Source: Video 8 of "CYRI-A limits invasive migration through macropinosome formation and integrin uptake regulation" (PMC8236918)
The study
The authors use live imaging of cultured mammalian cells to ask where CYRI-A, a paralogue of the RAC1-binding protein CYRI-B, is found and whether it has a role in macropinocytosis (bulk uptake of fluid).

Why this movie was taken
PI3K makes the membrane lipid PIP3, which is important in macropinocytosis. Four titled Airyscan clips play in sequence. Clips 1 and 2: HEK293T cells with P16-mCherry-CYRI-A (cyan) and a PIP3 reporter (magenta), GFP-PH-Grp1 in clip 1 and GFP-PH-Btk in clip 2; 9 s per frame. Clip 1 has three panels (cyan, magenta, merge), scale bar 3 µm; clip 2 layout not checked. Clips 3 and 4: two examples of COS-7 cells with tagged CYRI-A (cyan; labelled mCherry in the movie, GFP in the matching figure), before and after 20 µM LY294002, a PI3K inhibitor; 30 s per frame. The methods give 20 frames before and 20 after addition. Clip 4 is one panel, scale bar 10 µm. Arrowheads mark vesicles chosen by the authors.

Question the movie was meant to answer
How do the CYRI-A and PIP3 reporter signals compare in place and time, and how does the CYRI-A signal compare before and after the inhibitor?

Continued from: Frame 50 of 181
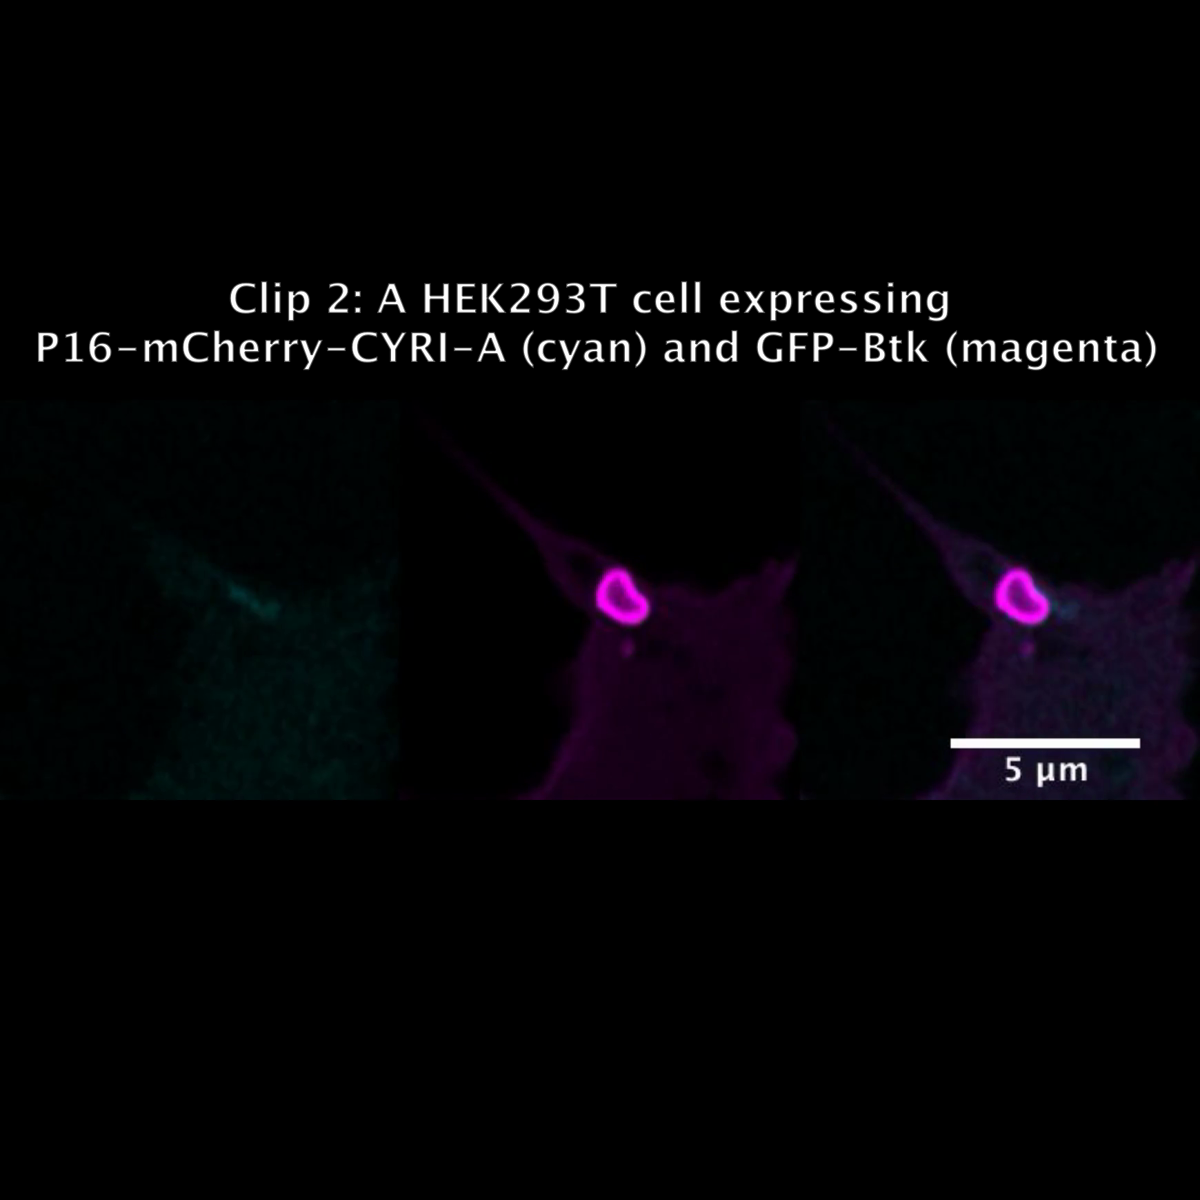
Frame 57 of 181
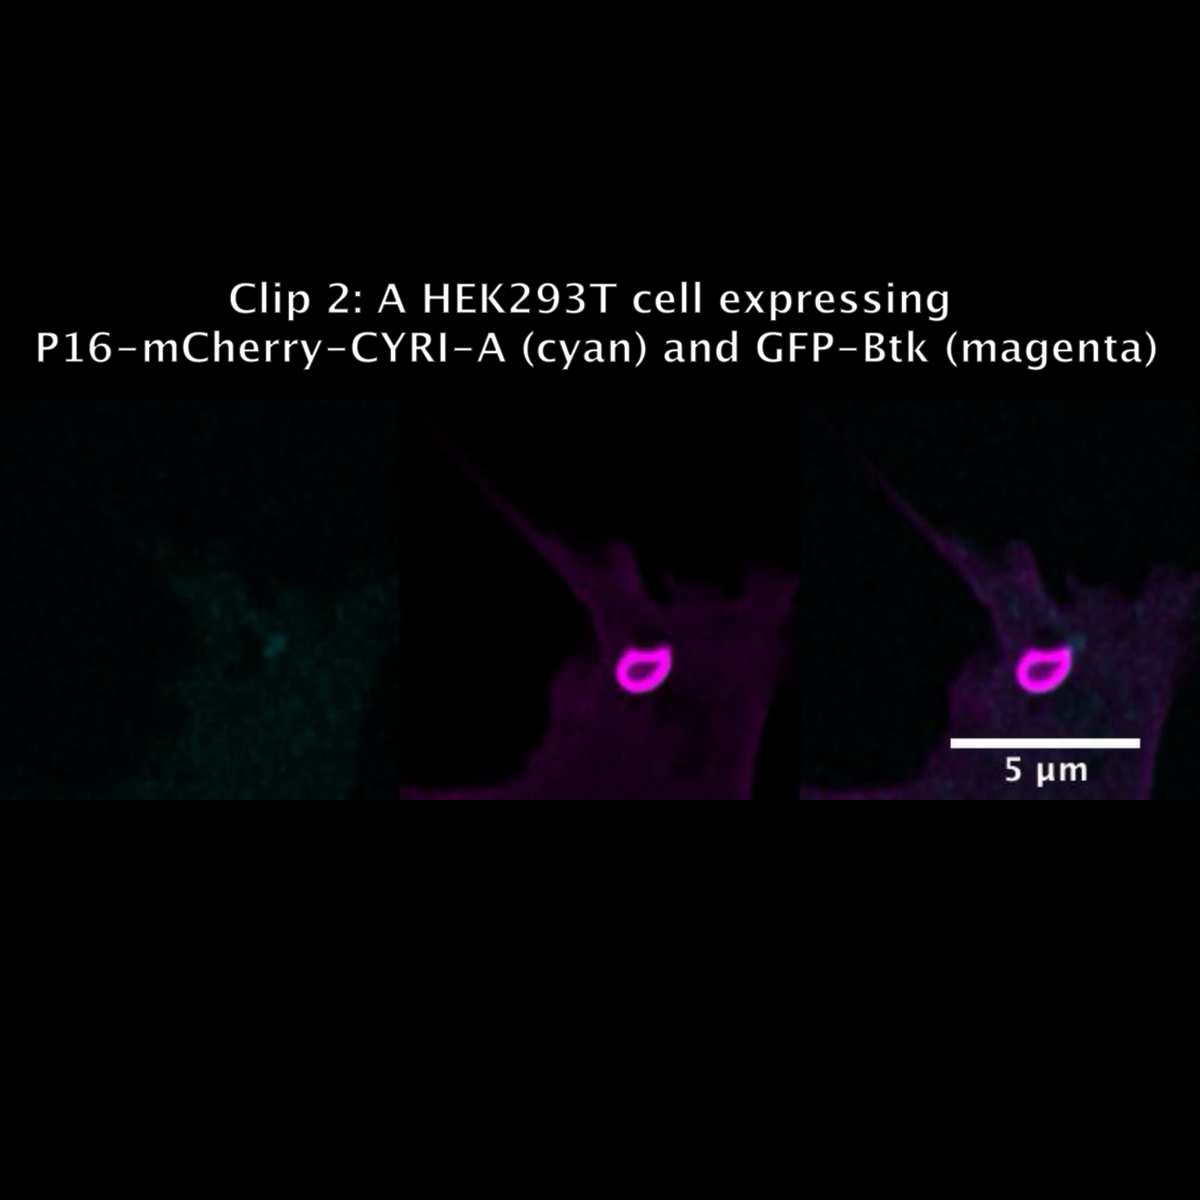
The cell carries its PIP3-rich vesicle about 2 µm deeper over 63 s, from the base of the arm into the cell body, without clearing the lipid. The PH-Btk rim stays intense, now for at least 198 s, so internalisation alone doesn't trigger PIP3 loss; the signal is near the display maximum, so a partial fall could be hidden. Continued PI3K activity or weak phosphatase access could explain this.

CYRI-A never encircles this vesicle, but the streak along its flank, about 1.6 µm long, more than doubles in brightness over 36 s, then breaks into two spots and fades. It could be a tubule or flattened compartment pressed against the vesicle and passing through its own brief CYRI-A phase, or recruitment to only one side of the vesicle.

The formerly coated vesicle's lumen stays visible in the arm for several frames without a CYRI-A rim, as expected after coat release, then is lost to view. The PIP3-rich vesicle rotates and changes from oval to teardrop to bean, its flattened side finally against a round dark space that could be that vesicle again or a cleft from outside. A small PIP3 spot disappears as the rich vesicle reaches it, by fusion or by being hidden.

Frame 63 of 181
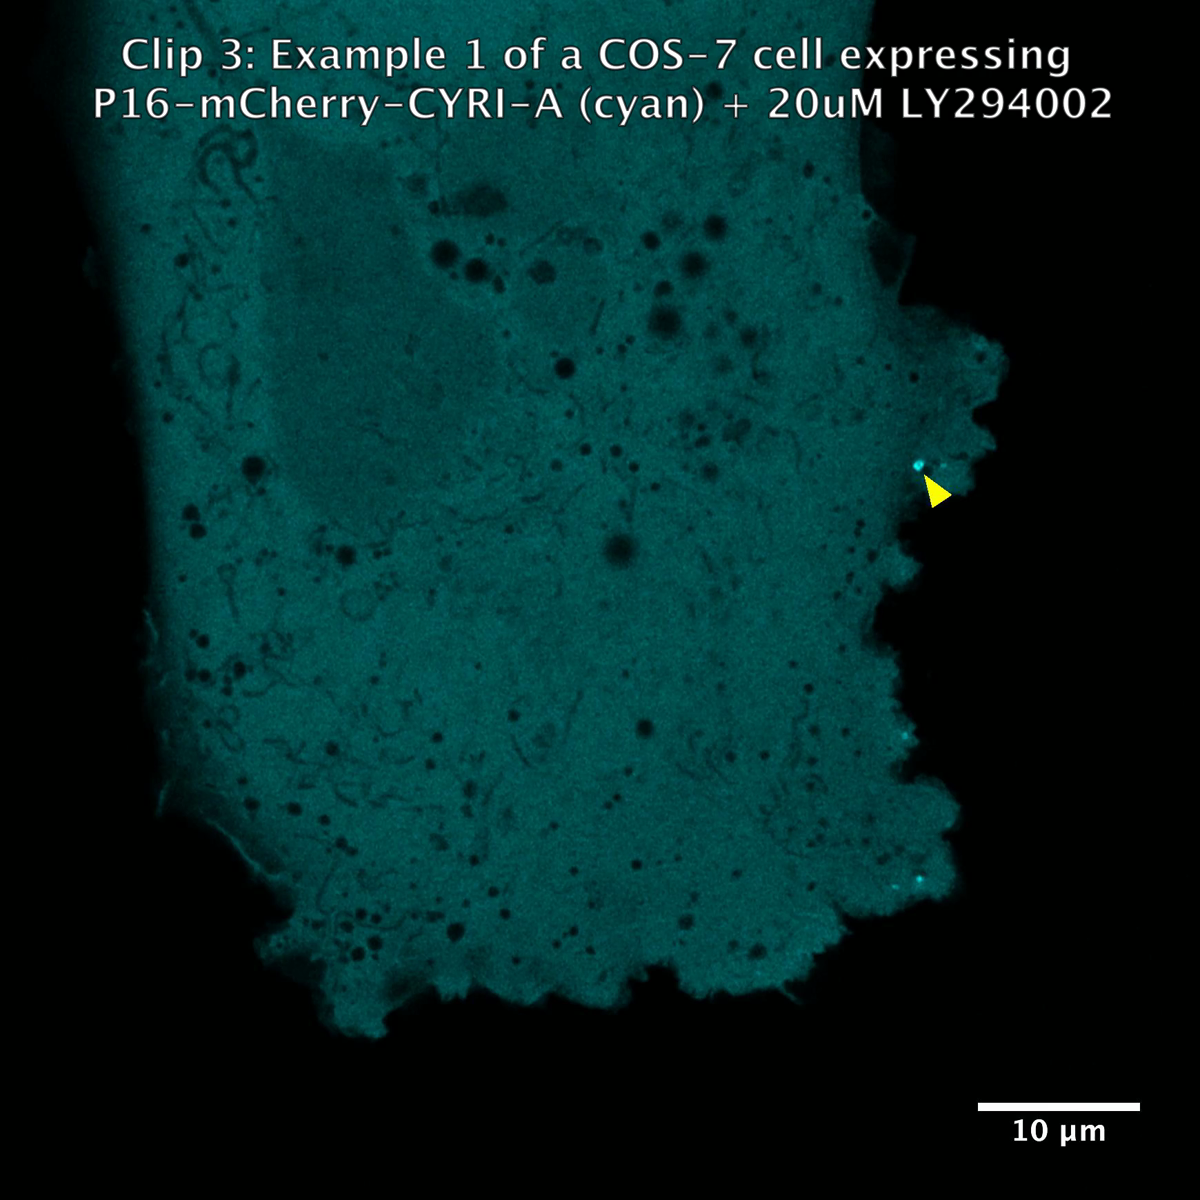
The movie moves to a COS-7 cell, where the question becomes whether CYRI-A recruitment needs ongoing PI3K activity. No PIP3 reporter is present here, so only CYRI-A can be read. The title names LY294002 for the whole clip; this is probably an early frame, before addition, but nothing in the image confirms that.

The cell concentrates CYRI-A in a few small foci along its ruffled margin. The arrowed one, about 0.6 µm across, sits at the base of a lobed protrusion beside a tiny dark space and a fainter spot. It may be a newly formed vesicle, too small to show a clear lumen. Such ruffles are where macropinosomes would be expected to form, whereas the smoother opposite edge has no comparable foci.

Most CYRI-A remains cytoplasmic, outlining the many dark round compartments and threadlike mitochondria that exclude it. The round ones, up to about 2 µm, lack CYRI-A rims; they could be older endosomes, consistent with a brief coat, or lipid droplets.

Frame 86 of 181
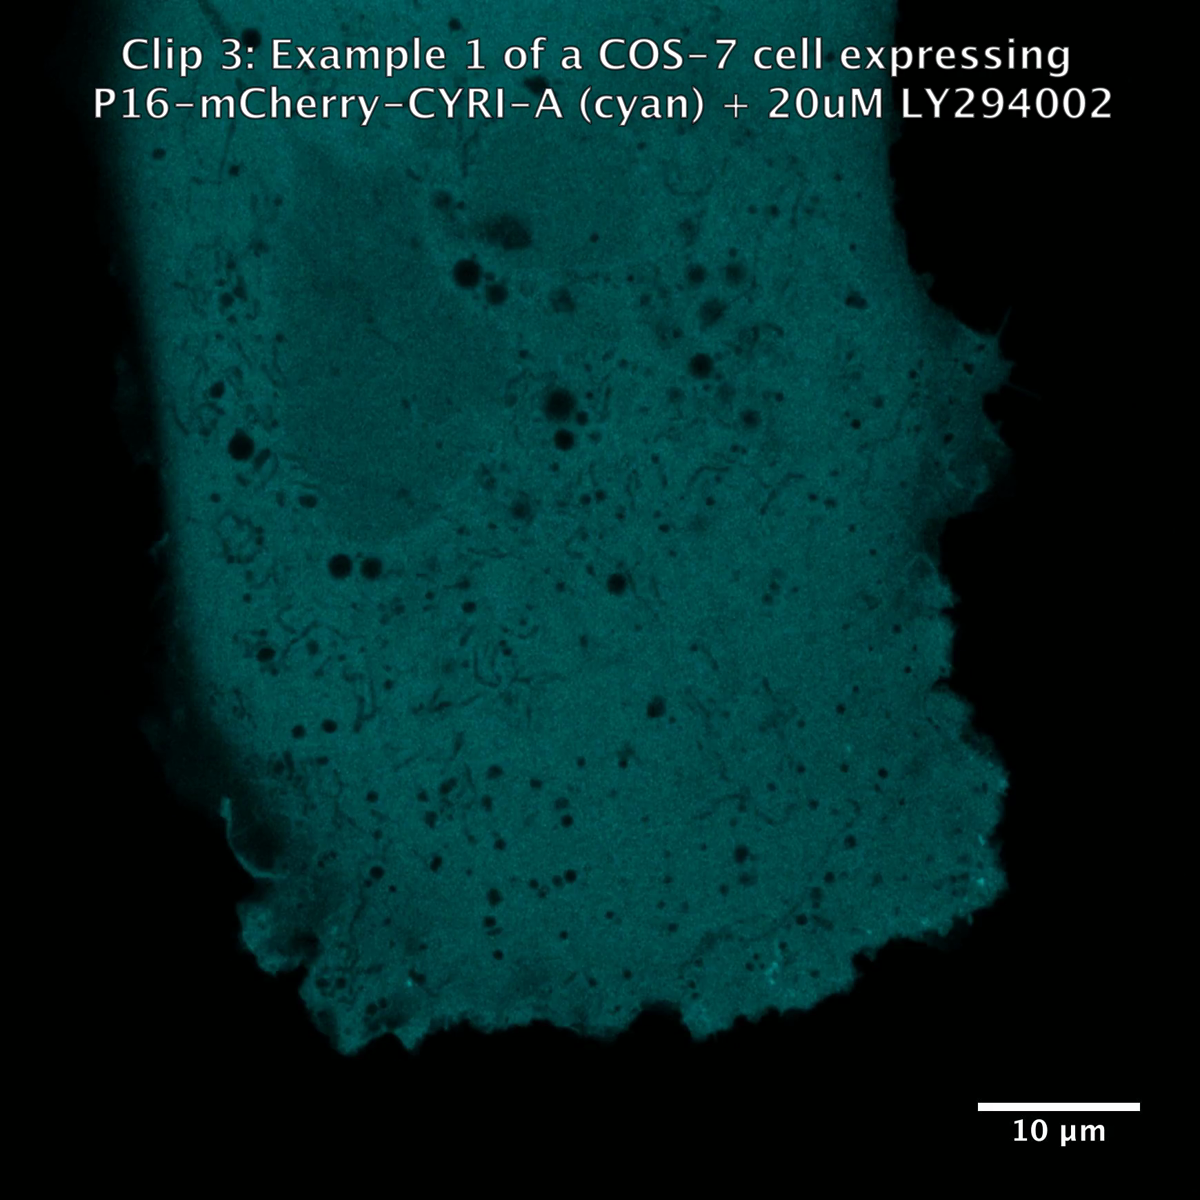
The COS-7 cell keeps producing short-lived CYRI-A foci along its ruffled margin. Over about 8 min, the focus marked earlier disappears within a minute and others appear at scattered sites, including two bright ones near the front that are gone 30 s later. Such turnover fits brief CYRI-A loading on small new vesicles, as in the HEK293T cells, but at 30 s per frame few can be followed from birth to loss, and most are too small to show a lumen. The larger dark compartments still lack rims.

Now only weak specks and a hazy patch remain near the edge. This is probably ordinary fluctuation: similarly sparse moments came and went earlier in the interval, and by the stated 20 frames before addition the cell should still be untreated. A single quiet frame therefore says little about PI3K.

The cell still protrudes: its ruffled margins advance about 2 µm while the opposite edge stays in place, so this part of the cell spreads slightly rather than migrating.

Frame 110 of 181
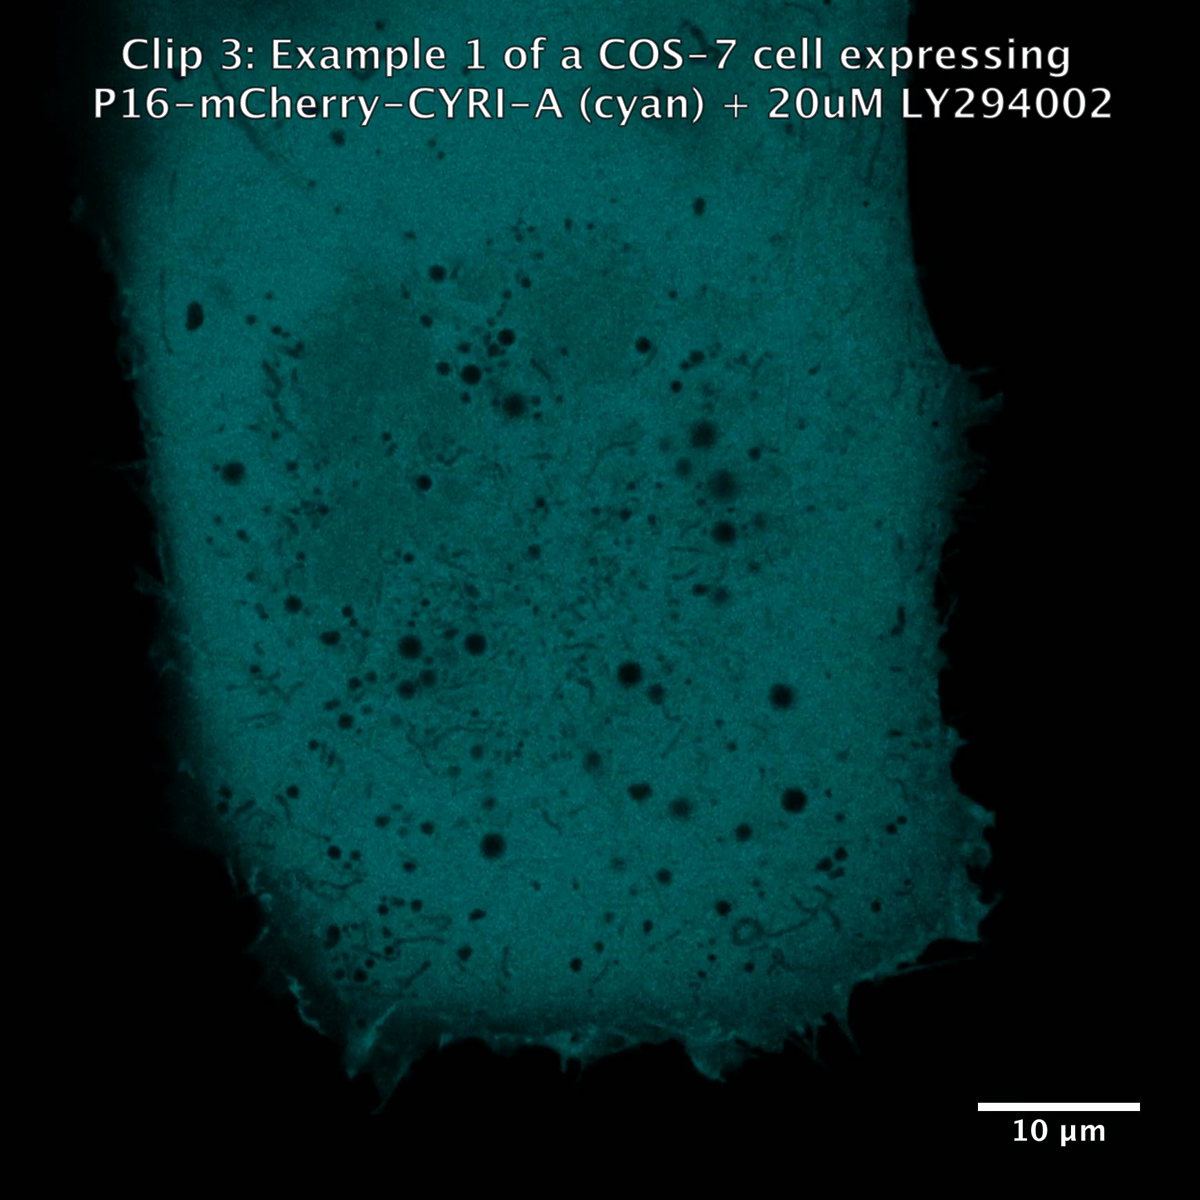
LY294002 is added in this interval, now marked on screen, and the COS-7 cell stops forming bright CYRI-A foci within about a minute. Until then the margin had recovered from its lull, with several bright foci still present in the frames just before addition. When the label appears only small specks remain, and none of comparable brightness forms over the next 6.5 min. The field shifts and the organelle pattern changes at the same step, so refocusing may sharpen the drop, but the margin stays in view and the absence lasts. Cytoplasmic CYRI-A rises slightly, so general fading isn't the cause.

The cell's lobed, ruffled front smooths and draws back about 2 µm, and by 2–3 min carries spikes and narrow folds, probably retraction fibres or filopodia. In macrophages LY294002 removes a PIP3 reporter at once and many ruffles recede, yet ruffling returns within 10 min and cups fail to seal [PMC8355319]. This cell may likewise be making fewer closed macropinosomes, rather than failing to coat existing ones; without PIP3 or fluid markers these can't be separated.

Round dark compartments remain rimless and no larger than before, so swelling isn't evident.

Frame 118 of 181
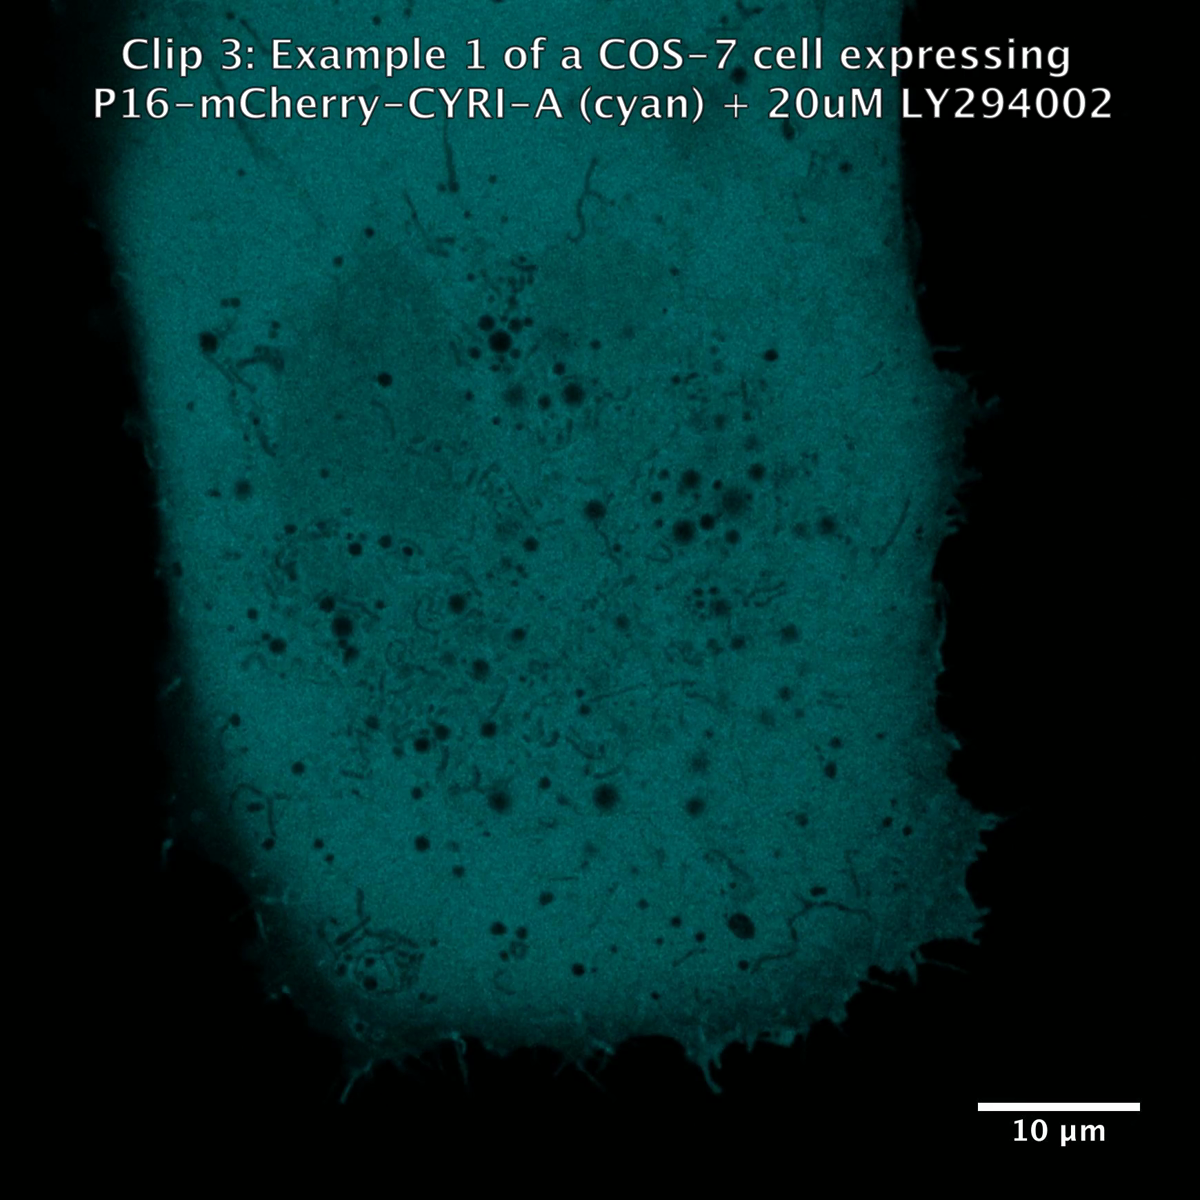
The COS-7 cell stays in a quiet state under LY294002: no distinct CYRI-A focus or ring forms over another 3 min, bringing the gap to about 9.5 min since the label. CYRI-A is still abundant in the cytoplasm, so the protein is present but not gathering on vesicles. This far outlasts the brief lulls seen before addition and strengthens the case for PI3K dependence, though reduced formation or closure of macropinosomes remains an equal explanation. The lower margin hardly advances and carries only short spikes and narrow folds, with no broad ruffles or cups.

The cell's interior remains active: round compartments and threadlike mitochondria keep rearranging, so general arrest is unlikely. The compartments remain rimless and no larger than about 2 µm.

